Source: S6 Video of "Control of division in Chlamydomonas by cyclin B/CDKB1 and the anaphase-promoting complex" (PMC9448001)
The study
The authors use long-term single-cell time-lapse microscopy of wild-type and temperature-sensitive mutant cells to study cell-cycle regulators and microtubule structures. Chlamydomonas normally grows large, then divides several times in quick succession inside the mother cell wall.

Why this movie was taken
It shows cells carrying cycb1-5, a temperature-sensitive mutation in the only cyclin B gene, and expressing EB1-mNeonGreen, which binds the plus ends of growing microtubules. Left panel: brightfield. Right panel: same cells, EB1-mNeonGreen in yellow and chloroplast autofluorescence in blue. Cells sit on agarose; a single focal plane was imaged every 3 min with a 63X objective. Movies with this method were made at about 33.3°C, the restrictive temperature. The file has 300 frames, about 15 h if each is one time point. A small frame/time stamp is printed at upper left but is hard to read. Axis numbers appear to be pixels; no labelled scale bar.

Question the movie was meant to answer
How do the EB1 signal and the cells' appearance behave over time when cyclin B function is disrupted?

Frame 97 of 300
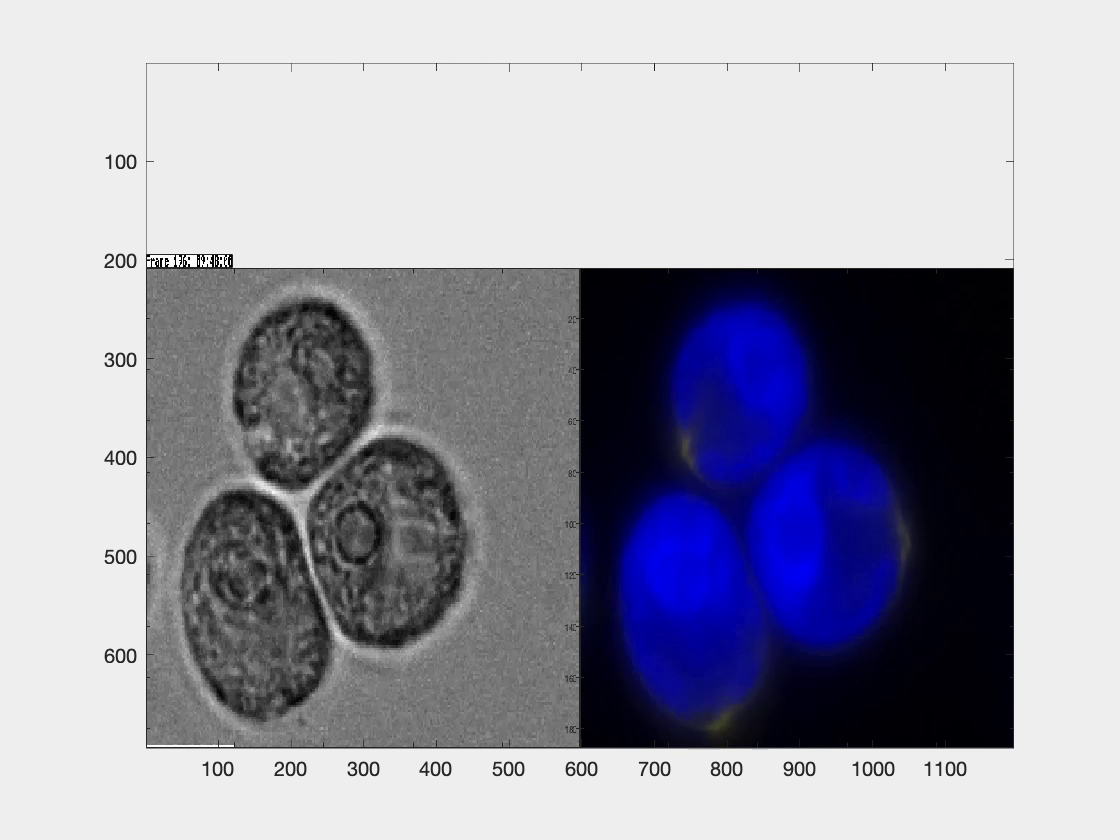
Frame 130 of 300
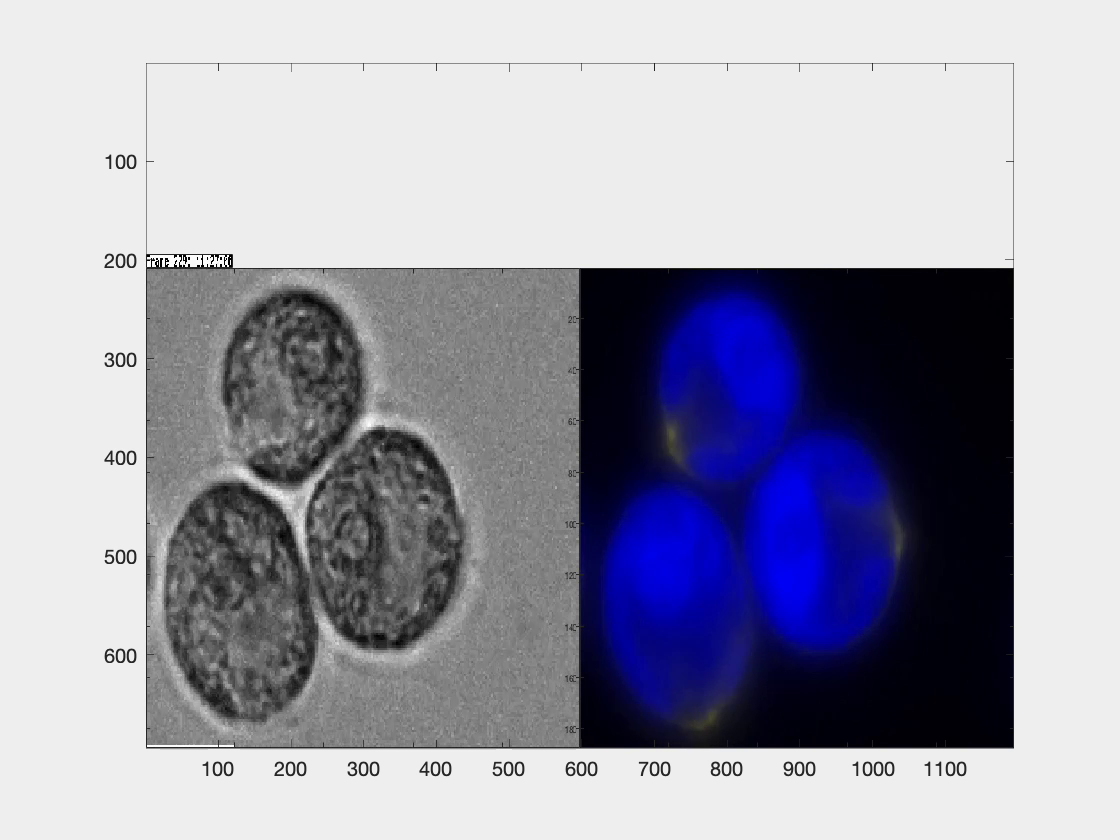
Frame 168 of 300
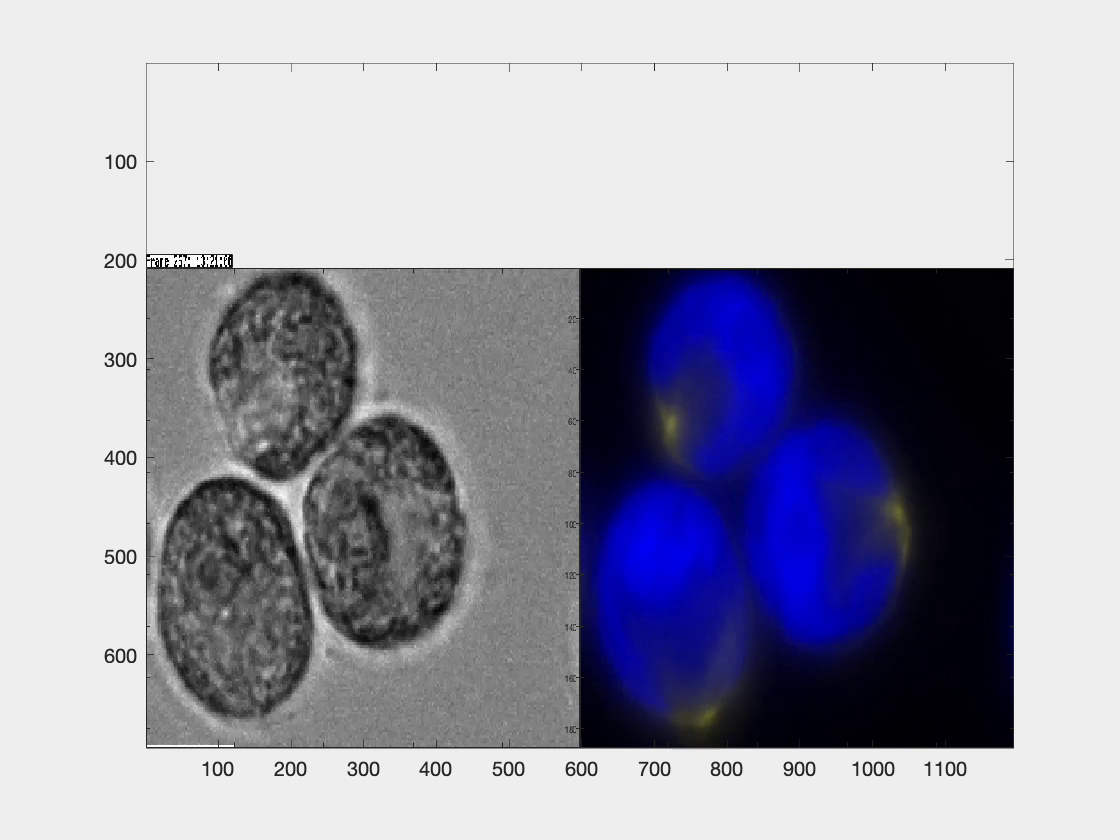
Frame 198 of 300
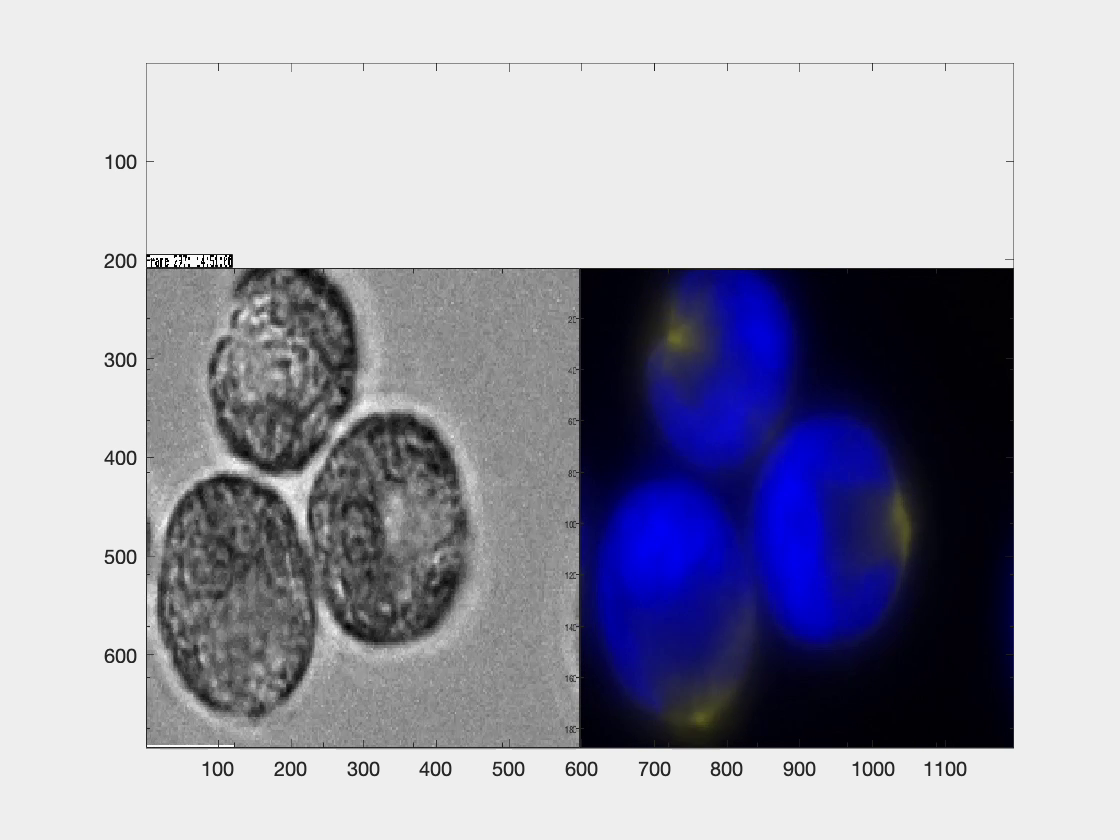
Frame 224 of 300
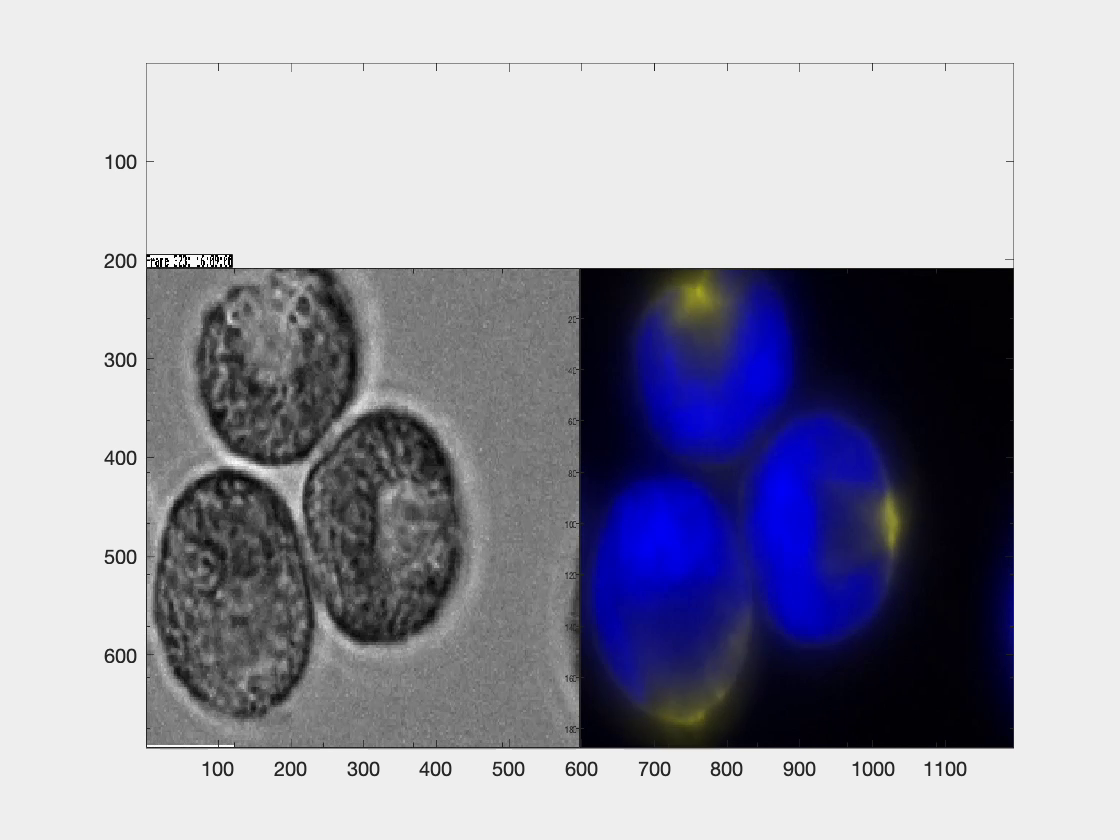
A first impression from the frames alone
Anterior EB1 array keeps growing for hours and never converts to a spindle. Seen: faint cortical EB1 crescents become much brighter foci, cones or broad caps with haze reaching inward beside the pale, probably nuclear zone. The chloroplast stays undivided and no two-pole structure appears. Known: wild-type cells pass through a brief stage of inward streaks before the spindle, and cyclin B/CDKB1 is reported to be needed for spindle formation. Inference: microtubule nucleation at the basal-body region may be switched to a pre-mitotic, high-growth mode with little cyclin B activity, and cyclin B may be needed for the later step of making the array bipolar. Continued strengthening, rather than a static arrest, suggests that the upstream signal is still running or that nothing ends this stage. More reporter per cell could also explain the brightening.

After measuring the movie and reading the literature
Cyclin B mutant algae brighten but never divide
In three filmed algae lacking working cyclin B, the microtubule-tip marker at the front of the cell brightens three- to four-fold without any visible spindle, but the rest of each cell brightens even more, so an unusually active pole is not shown.

What cannot be tested comes first: microtubule nucleation, total EB1 protein and an earlier-arrested mutant are not in these data, and the chloroplast subtraction may bias the key ratio.

A normal Chlamydomonas cell preparing to divide keeps growing microtubule tips focused near its anterior basal bodies, splits that spot in two and builds a short-lived spindle. The reader proposed that without cyclin B the anterior array keeps growing for hours, stuck in a high-growth pre-mitotic mode.

The brightening is real in 3 of 3 cells: polar EB1 signal rose 3- to 4-fold from frames 81-90 to the end, beginning at 7-10 h. It largely levels off near frames 216-225, and a hump there is shared by all cells, suggesting lamp, focus or processing effects. No spindle, chloroplast split or furrow was seen in 3 of 3. Small sub-foci appear in two cells, closer than the cdc27 pole pair.

The reader's own test was polar over whole-cell EB1. Non-polar signal rose 5- to 10-fold, and the ratio ended lower than at frames 81-95 in 3 of 3 cells, at every disc size. The result is not uniform. The ratio rose early, in frames 1-60, in 3 of 3. In the right cell, the reader's clearest example, the focus above haze rose 3.8-fold and its share of signal edged up after frame 121; in the other two that share fell. Real array growth is therefore likely in one cell.

Among controls, all four cdc20-1 cells, with cyclin B present, also brightened two- to three-fold before the spindle, so brightening of an unsplit pole is not peculiar to cyclin B loss. Polar share rose before the spindle in 5 of 6 control cells, unlike the end result in cycb1-5, but discs and time windows differed. All four other movies show spindles.

I infer, at about 0.55, that most of the rise is EB1 signal accumulating through the cell and seen in a widening chloroplast-free zone. A dedicated nucleation switch is possible but not shown.

The source paper already states that the anterior spot persists without splitting or spindle formation, and contrasts this with normal mitotic gene induction. Fig 8 shows late brightening in two more cells, while the text likens the signal to G1. Fig 11 measures only wild type and cdc20-1. The nearest other paper opened, PMC8081180, reports the same block with other markers. What is left is one unquantified detail, measured here in three cells of one movie.

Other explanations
1. Specific switch of the basal-body region to high-growth pre-mitotic mode (first reader). FOR: focal excess rose 3.8x/2.7x/1.4x (right/top/left); focal share rose after frame 121 in 1 of 3; onset at 7.2-9.7 h, near the time the wild-type (about 8:54) and cdc20-1 (about 7:24) movies enter mitosis; mitotic genes reported induced without CDKB1. AGAINST: focal share fell in 2 of 3 over the same period and overall polar share ended lower in 3 of 3. Needs comet counts, raw z-stacks and cdka1; none available. About 0.25.
2. Imaging or processing artefact: focus, lamp, subtraction ratio recalculated for each frame, chloroplast signal falling after about frame 245. FOR: shared wobble and hump. AGAINST: onsets differ among cells and precede the blue drop. About 0.1 as main cause; likely contributes to the hump and to ratio bias.
3. Long-arrest decline or damage. FOR: late blue drop, granular brightfield, change at 298-300. AGAINST: rise starts many hours earlier. About 0.05.
4. Spindle out of plane. Cannot be excluded from one plane, but no chloroplast split or furrow in 3 of 3, and spindles were obvious in cdc27 and cdc20 by the same method. About 0.03.

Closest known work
PMC9448001 (source, opened): same strain and movie; reports persistent anterior spot, no pole splitting, no spindle. Left over: it calls the signal G1-like and, in the passages read, gives no amount over time for cycb1-5.
PMC8081180 (opened at passages): nearest other paper; spindle formation described as dependent on CDKB1 and CYCB1, and cycb1-5 shows sustained nuclear MCM4. Same block; no EB1 measurement in the passages returned.
The older tubulin-staining work on cdkb1-1 and cycb1-5 (source refs 28, 29) was not found or opened. Searches 22-24, 26-29, 34, 36 returned no report of EB1 amount over time in cyclin B-deficient Chlamydomonas; they cover only open PMC titles and abstracts.

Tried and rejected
Automatic threshold and watershed segmentation failed (poles dropped out, touching cells merged); numbers discarded. First script failed on a missing module. Sub-foci tested as pole splitting and rejected: closer than the cdc27 pair and no spindle followed. Splices, repeats and saturation checked and rejected. Absolute brightness was not compared between movies because display scale and zoom differ. The esp1 movie was judged by eye only. A ratio restricted to chloroplast-free pixels, and identical disc and time windows in controls, were not run because the call budget was nearly used.

